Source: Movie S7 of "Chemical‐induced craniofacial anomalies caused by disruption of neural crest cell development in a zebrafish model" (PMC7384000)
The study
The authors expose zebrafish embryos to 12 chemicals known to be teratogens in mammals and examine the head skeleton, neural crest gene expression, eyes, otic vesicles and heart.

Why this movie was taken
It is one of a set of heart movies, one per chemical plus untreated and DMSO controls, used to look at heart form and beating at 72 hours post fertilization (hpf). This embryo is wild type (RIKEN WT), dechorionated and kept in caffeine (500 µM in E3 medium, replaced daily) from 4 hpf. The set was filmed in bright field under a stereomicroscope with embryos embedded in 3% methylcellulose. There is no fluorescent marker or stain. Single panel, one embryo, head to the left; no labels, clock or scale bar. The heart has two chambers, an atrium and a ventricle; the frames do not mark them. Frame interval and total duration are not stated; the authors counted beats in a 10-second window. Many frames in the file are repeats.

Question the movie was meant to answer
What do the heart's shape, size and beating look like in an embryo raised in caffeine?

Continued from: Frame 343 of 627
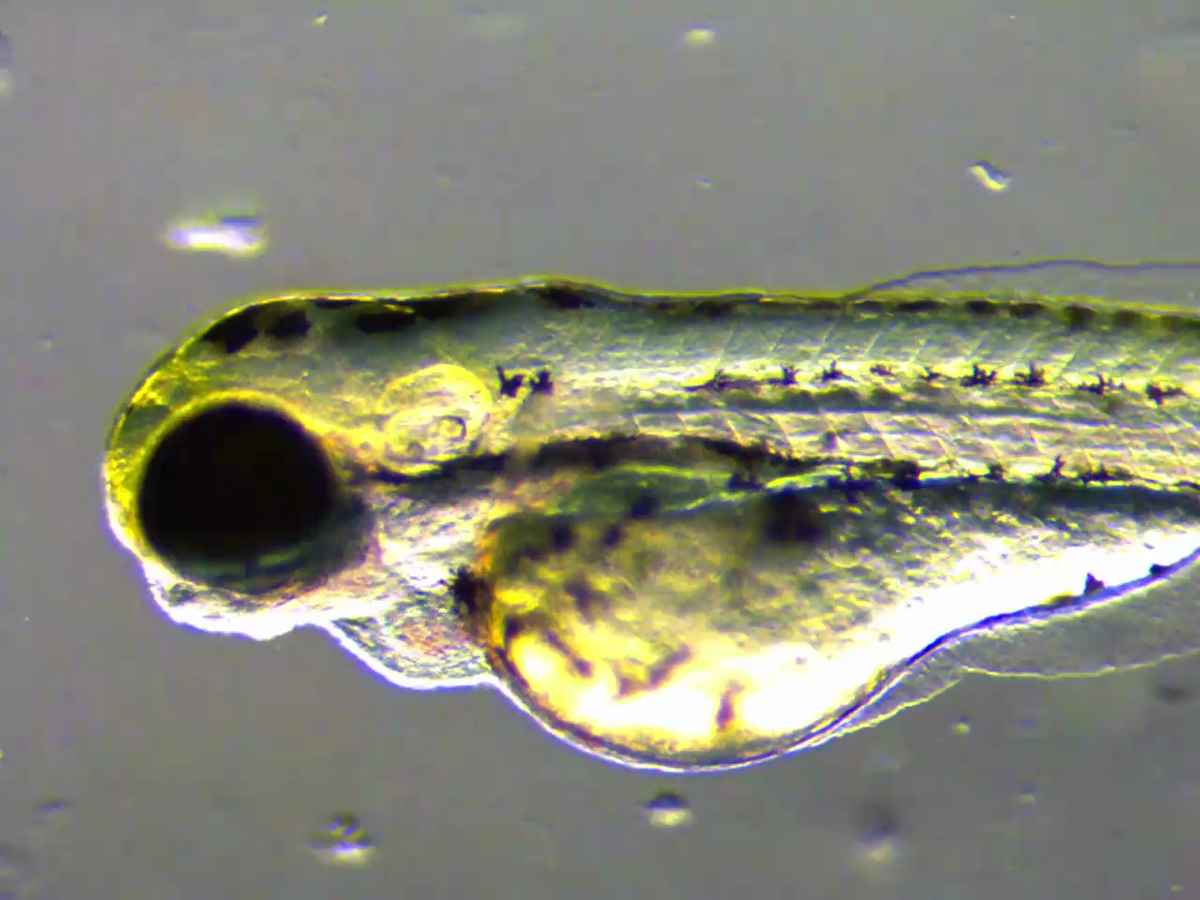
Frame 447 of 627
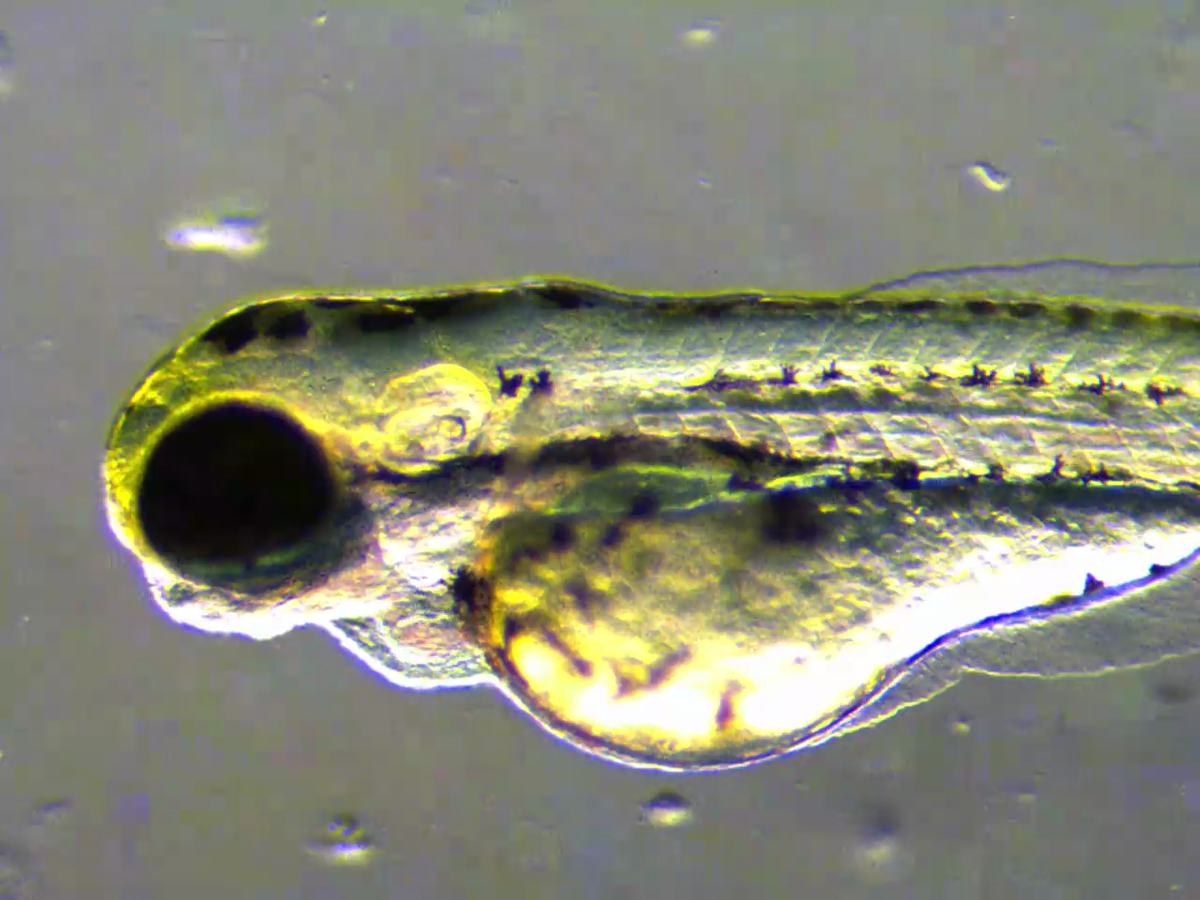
The heart keeps the same pumping pattern nearly five beats later, with no loss in how strongly blood gathers and moves on, so this embryo shows no visible fatigue or failing output in caffeine. Within the latest beat, blood gathers into a central pool, becomes dense and elongated toward the head, then shrinks to a small patch below the pharynx. As that patch fades, blood reappears as a streak near the yolk front and spreads into the middle of the heart, consistent with venous refilling.

A smooth pale band curves around the front and underside of the heart, well inside the still pericardial wall. It sharpens each time the pool leaves and blurs as the pool fills, so it is probably chamber wall drawn inward by contraction. That timing ties it to whichever chamber holds the pool, which is more likely the atrium, so the band does not by itself mark a contracting ventricle.

The space outside the band is exposed as the chamber empties. Because the pericardial contour has not expanded, it does not show oedema accumulating. Looping remains unresolved.

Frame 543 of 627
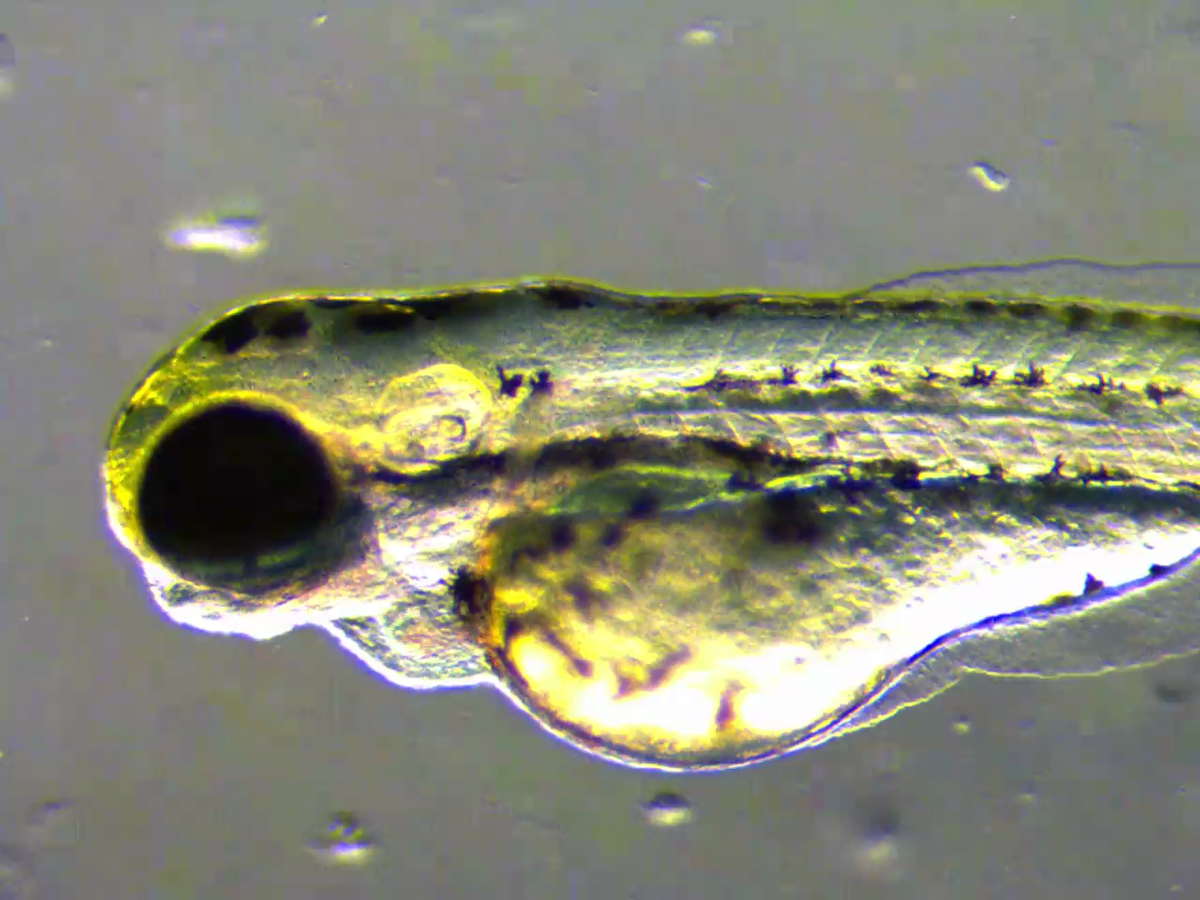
The heart is still pumping in the same sequence about four beats later, so this embryo shows no visible loss of coordinated contraction in caffeine. In the latest cycle, diffuse blood condenses into a dense central pool, shifts obliquely toward the pharynx and thins there. It then fades as blood gathers again on the yolk side, and the current frame catches this partly filled state. Such repeated emptying and refilling suggests that calcium still rises and falls effectively with each beat, although calcium itself is not seen.

A curved edge persists at the front of the heart, but the smooth band along its underside has broken into textured tissue. The heart is simply at another point in the beat: the band was sharp while blood was at the front earlier in this cycle and has blurred now that the pool is refilling. This supports a chamber wall that moves in and out with each contraction, although tissue passing through the focal plane could add to it.

The pericardial contour is unchanged, giving no sign of growing oedema. Beats remain evenly spaced. Looping is unresolved.

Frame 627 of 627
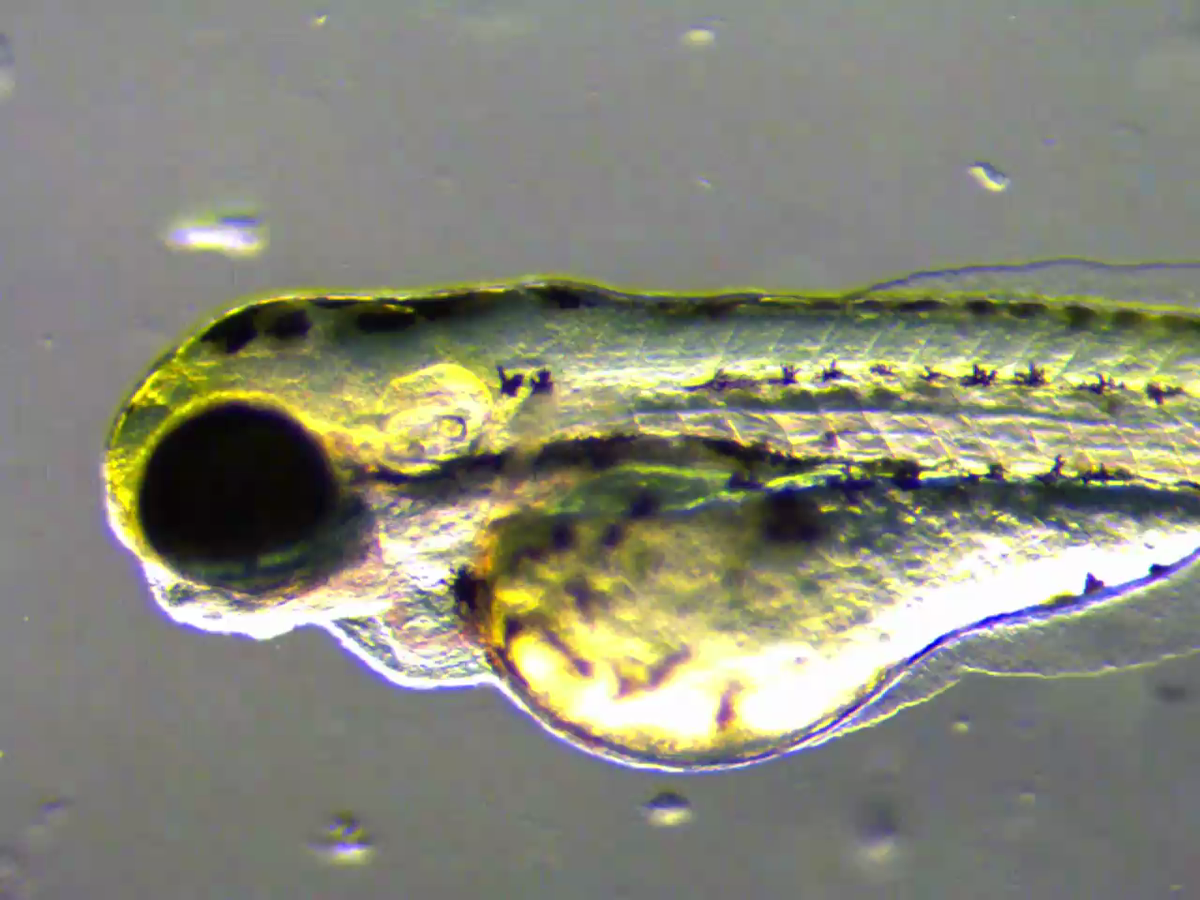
The heart ends the movie still pumping, and this last beat closes with blood moved forward while the venous side refills. Diffuse blood condenses into a dense pool, stretches toward the pharynx and fades to a small patch there as blood returns beside the yolk front. The same order from first beat to last suggests that pacemaking, conduction and calcium cycling remain coordinated in caffeine.

The smooth pale band around the front and underside of the heart is sharp again as the central pool thins. Its return at the same phase favours a chamber wall moving with each beat, though movement through focus could contribute. It is tied to the emptying of the pool, more likely atrial than ventricular.

The beat takes about 22 frames here, against about 19 in the untreated movie and 21 in the DMSO movie. If all three run at the same frame rate, this heart is slightly slower, but one embryo of each cannot show a caffeine effect.

The pericardial contour is unchanged, so no progressive oedema appears. This embryo has a working, regular heart. Reduced looping or altered chamber size remains possible, and judging either needs clear chamber borders.

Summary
The three-day heart fills from veins at the yolk front and sends blood toward the gill arches through cycles of contraction and relaxation. Haemoglobin serves as a natural tracer: it gathers into a central pool by frame 5, then moves forward by frame 9 and is fading at the front by frame 11 as a streak returns near the yolk. This first interval is about half a beat. Blood keeps the emptied pattern in frames 13 and 25 because frames repeat. Refilling is clear by frame 135, and similar cycles continue through frames 233, 343, 447, 543 and 627.

The movie holds about 27 beats. After the opening freeze and a few frames of settling they recur every 20 to 24 frames, mean 22, with no skipped beat and no decline in how strongly blood gathers and moves on. Cardiomyocytes therefore keep contracting and relaxing together in caffeine, which implies working pacemaking, conduction and calcium cycling, though none is measured. The pericardial wall stays fixed, while a pale edge inside it, probably chamber wall, sharpens each time the central pool leaves. No time in seconds can be given.

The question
The movie answers partly. This caffeine-raised heart beats regularly, and it moves blood from the yolk side toward the pharynx from first frame to last. Its beat takes about 22 frames, against 19 in the untreated movie and 21 in the DMSO movie. If frame rates match, it is about 16% slower than the first and 6% slower than the second. The two controls differ from each other by about as much, so one embryo of each shows no clear effect on rate.

Shape and size are answered less well. The pericardial bulge does not grow during the movie, but it is deeper than in either control (roughly twice the untreated and 1.3 times the DMSO depth) and about a third as deep as in the retinoic-acid movie. The eye is also smaller than in the controls. Mild oedema with some general delay would fit. Elsewhere, caffeine at 0.15 mg/mL, somewhat above the dose here, gave delayed development, enlarged yolk and pericardial oedema [PMC13509330]. Chamber borders are indistinct, so chamber proportions remain open.

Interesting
First, the two early still stretches, around frames 11–25 and 105–115, are not pauses of the heart. The first occurs at the same frames in the untreated and DMSO movies. After the second, the beat reappears on schedule, so the heart kept beating unseen. Confidence is high. Original timestamps would confirm it.

Second, blood takes a straighter path than in the controls. In both control hearts it runs down and forward into a ventral ventricle, then turns up toward the pharynx; here it runs straight forward and up. Yolk-side and front pools alternate about half a beat apart, much as atrium and ventricle do in the controls, so the central pool is probably atrial and the front patch ventricular. This could mean chambers more in line from reduced looping, or only a different tilt of the embryo. Confidence is low to moderate. Chamber-specific myocardial and red-cell reporters, viewed from the front as well, would decide and would also detect valve backflow.

Third, a narrow space separates the moving pale edge from the fixed pericardial wall. It could be room exposed by contraction, a small or unlooped heart, or slight oedema. I am moderately sure of the space, but not its cause. Measuring chamber and pericardial areas at full filling and full emptying, in many controls and across caffeine doses, would test this.

